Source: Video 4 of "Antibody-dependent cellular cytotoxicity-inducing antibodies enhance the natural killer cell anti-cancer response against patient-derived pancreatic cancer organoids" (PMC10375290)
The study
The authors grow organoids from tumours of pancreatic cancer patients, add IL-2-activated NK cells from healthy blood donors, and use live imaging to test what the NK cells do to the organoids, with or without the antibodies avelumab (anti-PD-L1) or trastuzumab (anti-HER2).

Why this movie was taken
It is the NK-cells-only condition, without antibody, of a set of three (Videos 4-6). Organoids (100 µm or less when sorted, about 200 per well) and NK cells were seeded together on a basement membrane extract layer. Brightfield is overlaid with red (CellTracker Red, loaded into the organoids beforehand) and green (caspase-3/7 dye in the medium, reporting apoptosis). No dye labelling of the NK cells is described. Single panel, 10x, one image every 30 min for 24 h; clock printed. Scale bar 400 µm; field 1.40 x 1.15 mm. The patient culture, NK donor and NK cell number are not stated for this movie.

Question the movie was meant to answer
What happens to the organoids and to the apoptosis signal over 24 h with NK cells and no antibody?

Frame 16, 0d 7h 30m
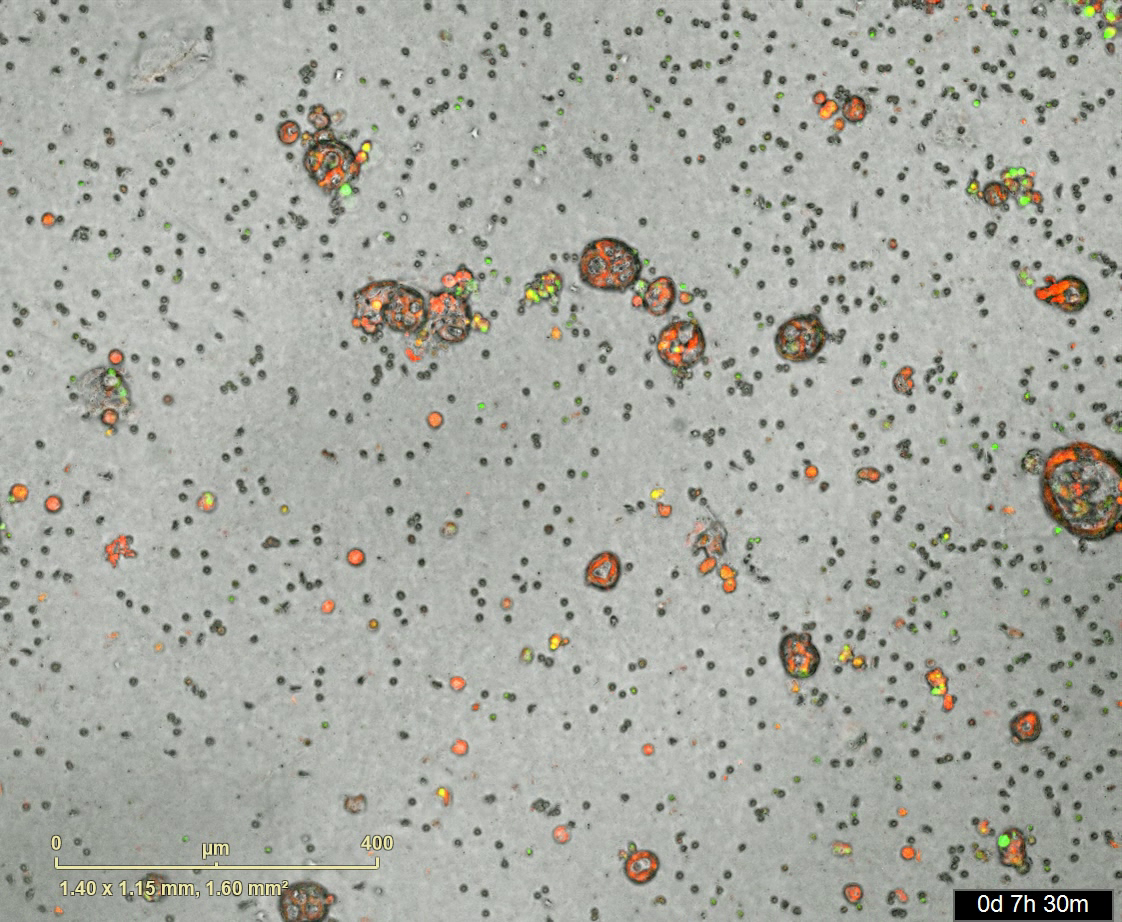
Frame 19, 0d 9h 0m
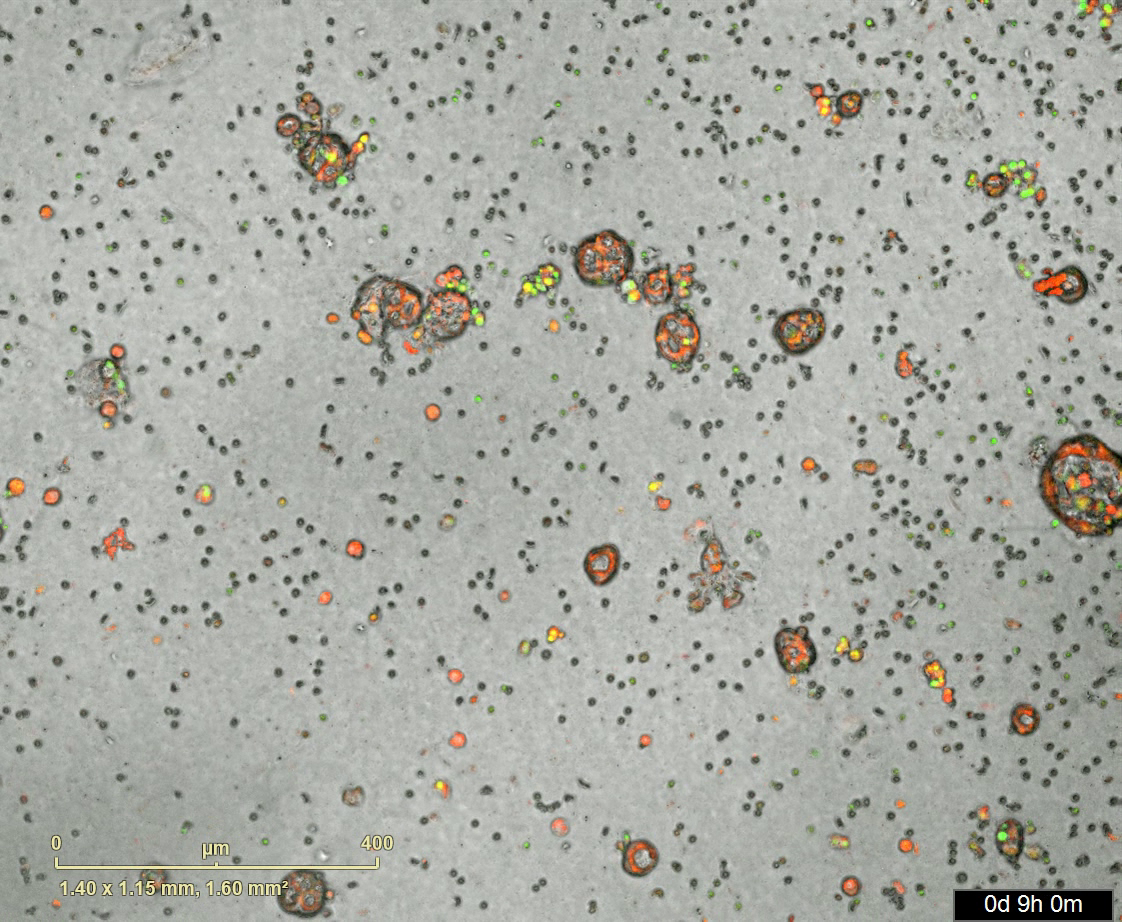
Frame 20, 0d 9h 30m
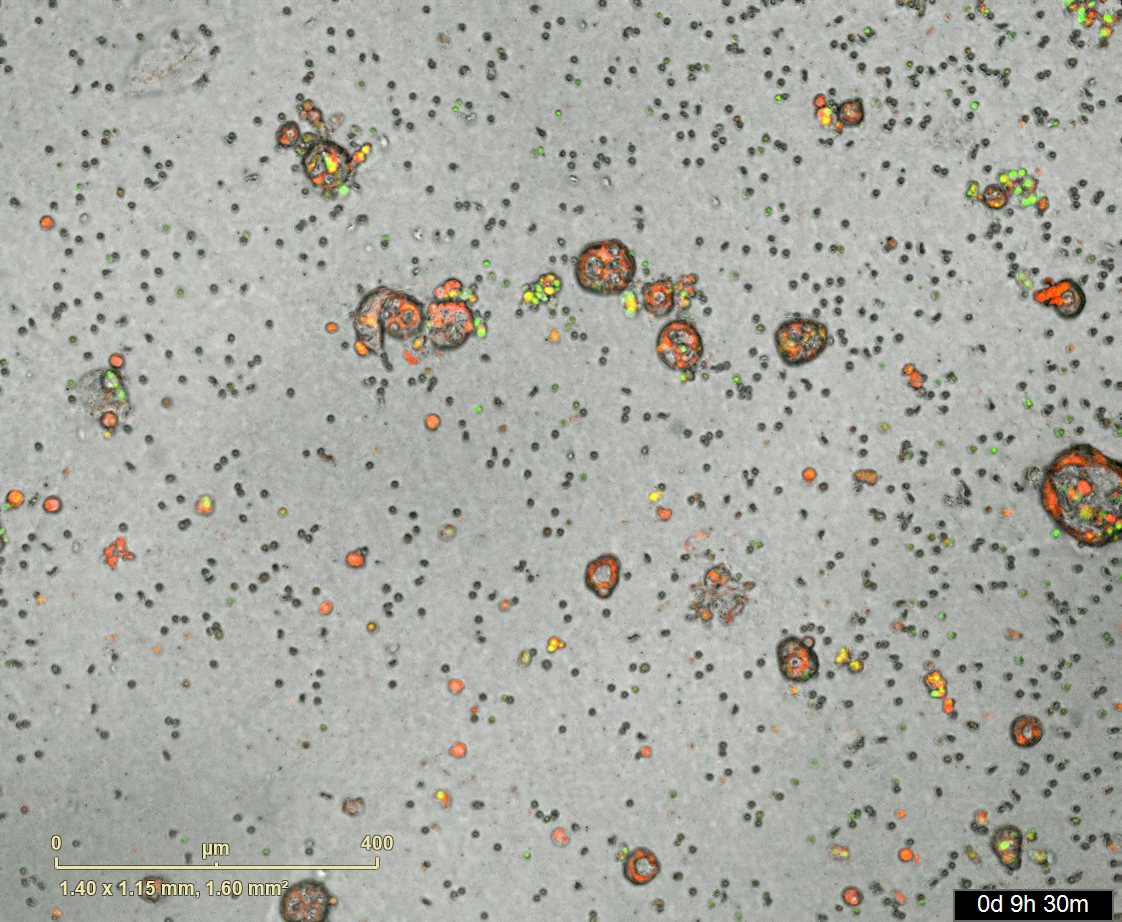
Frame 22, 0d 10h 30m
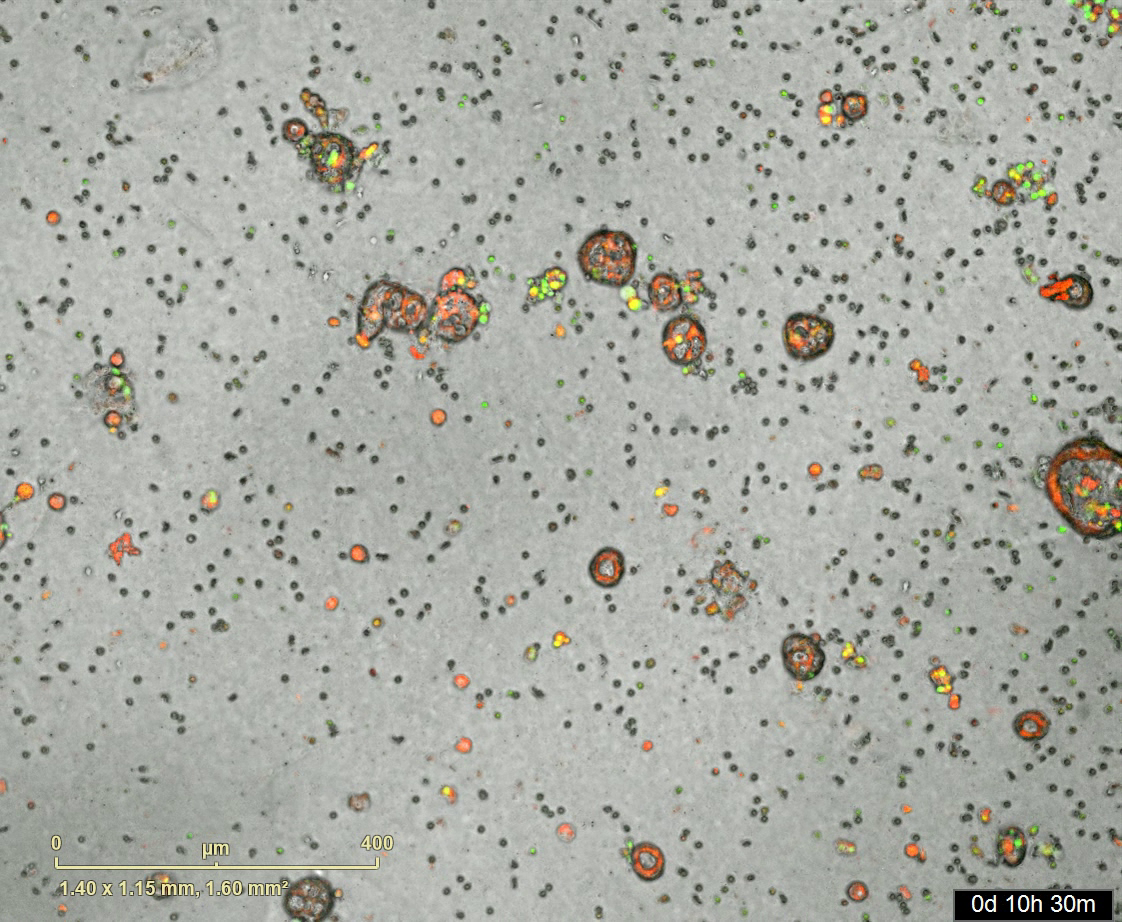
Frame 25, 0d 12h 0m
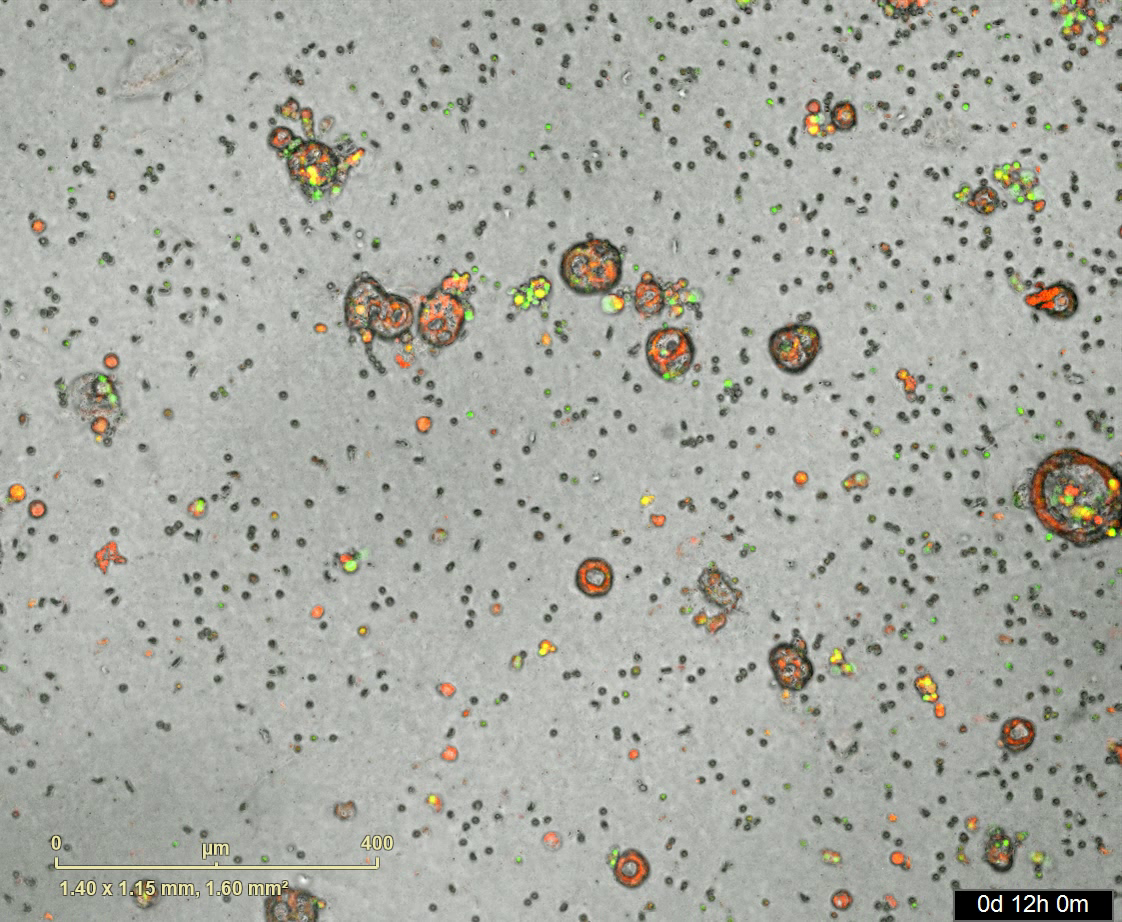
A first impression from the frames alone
Caspase-positive cells accumulate in the lumen behind a wall that stays loaded and mostly caspase-negative. Seen: luminal caspase signal is sparse early, expands from about 7h, then levels off after about 13-15h, while the wall remains continuous and largely caspase-negative. CellTracker in the wall looks darker late than early. Inference: either the wall extrudes damaged cells inward and thereby preserves its barrier, or older luminal cells die from lost attachment, or NK cells or soluble death ligands reach the lumen. The plateau suggests a finite pool of susceptible luminal cells rather than continuing attack on the wall. If so, much of this organoid's apoptosis score comes from cells that do not belong to its living epithelium.

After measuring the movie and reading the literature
Dying cells collect inside organoids under NK attack
In 7 of 9 hand-picked pancreatic cancer organoids filmed with natural killer cells, the apoptosis signal at 24 hours was at least twice as dense in the interior as in the wall, against 0 of 3 filmed without natural killer cells; what puts the dying cells there was not tested.

Untested first: no cell was followed from wall to lumen, NK cells are unlabelled, there are no optical sections or barrier assay, and the NK-free movie may come from another patient culture. What follows shows where the signal is, not why.

The observation holds. In the large edge organoid of Video 4 the interior is almost free of caspase signal until about 8 h, peaks at 19% of pixels at 16.5 h and stays at 13-17%, while the wall ring reaches a few percent and ends near 1%. The signal is about four bodies. A nearby green speck keeps its peak but its summed signal nearly doubles, far less than the interior rise.

Across movies, 7 of 9 hand-picked organoids with NK cells end with interior green at least 4% and twice the wall value, against 0 of 3 without NK cells. The wall is also below 5% in only 5 of 9. Exceptions matter: Video 3b has nearly equal wall and lumen, Video 2a has none, and in Video 5c the wall turns green before the lumen. Outside debris exceeds the lumen in Videos 5a and 5c. Some clusters and broken objects in the NK-free movie contain interior green too.

How cells get there is unsettled. Labelled interior area rises in 4 of 6 NK organoids measured, including Video 4, and falls in 2, where recolouring of resident material is enough; cyst contraction inflates some of the rises. Inward movement of wall material before the green rise was seen in one organoid, in Video 6. I favour a mixture of inward movement and death of resident cells. Attachment-loss death and soluble killing remain possible.

Two inferences fail. The plateau does not prove a finite pool, since a luminal body in Video 5a fades from yellow to orange and Video 5b keeps rising. The darker wall is not an NK effect, since red fades without NK cells.

For scoring, almost all of this organoid's green is luminal (495 against 19 pixels) but that is about 4% of the field's green. The paper scores mean caspase intensity in a whole-organoid mask. Its Supplementary Figure 2 pictures green inside an organoid that later expands, without comment on location; Figures 5-7 and several supplementary images were not opened. Elimination of caspase-positive cells into the lumen of pancreatic cancer organoids is published without immune cells (PMC11269295). What remains is a new case of a known kind: such signal under NK attack.

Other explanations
1. Cells already in the lumen dying from loss of attachment, independent of NK cells: about 20%. For: red bodies inside at time 0; two organoids with no added material; NK-free death inside pancreatic cancer organoids is published. Against: 0 of 3 Video 1 organoids, one with red interior material throughout. Missing test: matched NK-free wells.
2. Resident cells killed by soluble NK factors or NK cells inside: about 15%. For: contact-free killing is reported for bile duct cancer organoids. Against: no NK-sized cell seen crossing a wall, but NK cells are unlabelled. Missing test: labelled NK cells.
3. Projection from roof or floor: about 8%. Against: ring/disc ratio; bodies within an optically clear lumen in Video 5a. Missing test: optical sections.
4. Display or threshold artefact: about 2%. The debris spot's summed signal nearly doubles, far less than the lumen rise.

Finite-pool reading of the plateau: not supported. A Video 5a body goes from yellow back to orange by 21-24 h, so gain may balance loss; Video 5b keeps rising to 24 h.

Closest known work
Nearest, opened (passages): PMC11269295, pancreatic cancer organoids with live caspase-3 imaging; central cells die largely in place, later epithelial cells are eliminated toward the lumen and also outward. Same: caspase-positive cells in the lumen of a continuing epithelium. Differs: no immune cells. Left as new: only that such interior signal accompanies NK attack (7 of 9 against 0 of 3).
PMC9381772 (passages): bile duct cancer organoids with T cells; more caspase signal, contact-free killing; wall and lumen not separated in passages read.
PMC12461661 (passages): CAR-NK cells lyse breast organoids from the outer margin, layer by layer; contrasting geometry.
PMC9204536 (passages): NK-conditioned medium on colon cancer organoids; apoptosis by flow cytometry, no location.
PMC9079111 and PMC10066035 (abstracts only): extruded dead cells in the organoid lumen; infected cells extruded from the apical surface of colon organoids.

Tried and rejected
Measurements against a clean "green lumen, negative wall" pattern: Video 3b late lumen 6.6% against wall 4.4%, with wall above lumen at 10-14 h; Video 5c wall at 3-6% from 4 h while the lumen stays below 1% until about 11 h; late wall 7.6% in Video 3c and 10.7% in Video 5b; Video 2a no luminal signal. Outward shedding is at least as strong in places: late outside ring 17.8% against lumen 13.2% in Video 5c, 9.2% against 4.2% in Video 5a.
Whole-field segmentation at 24 h merged organoids with debris and is only supportive: inner >=5% and over twice outer in 0 of 20 Video 1 objects, 0 of 7 in Video 2, 4 of 16 in Video 4.
Failed runs: a check (no output) and the end of a check (memory), redone in checks. Circle fits are poor for frame 1 of Video 1a and elongated late Video 5a. Rejected: wall darkening as an NK effect; plateau as proof of a finite pool; lumen dominating the field's apoptosis (495 of 11,160 green pixels, about 4%).

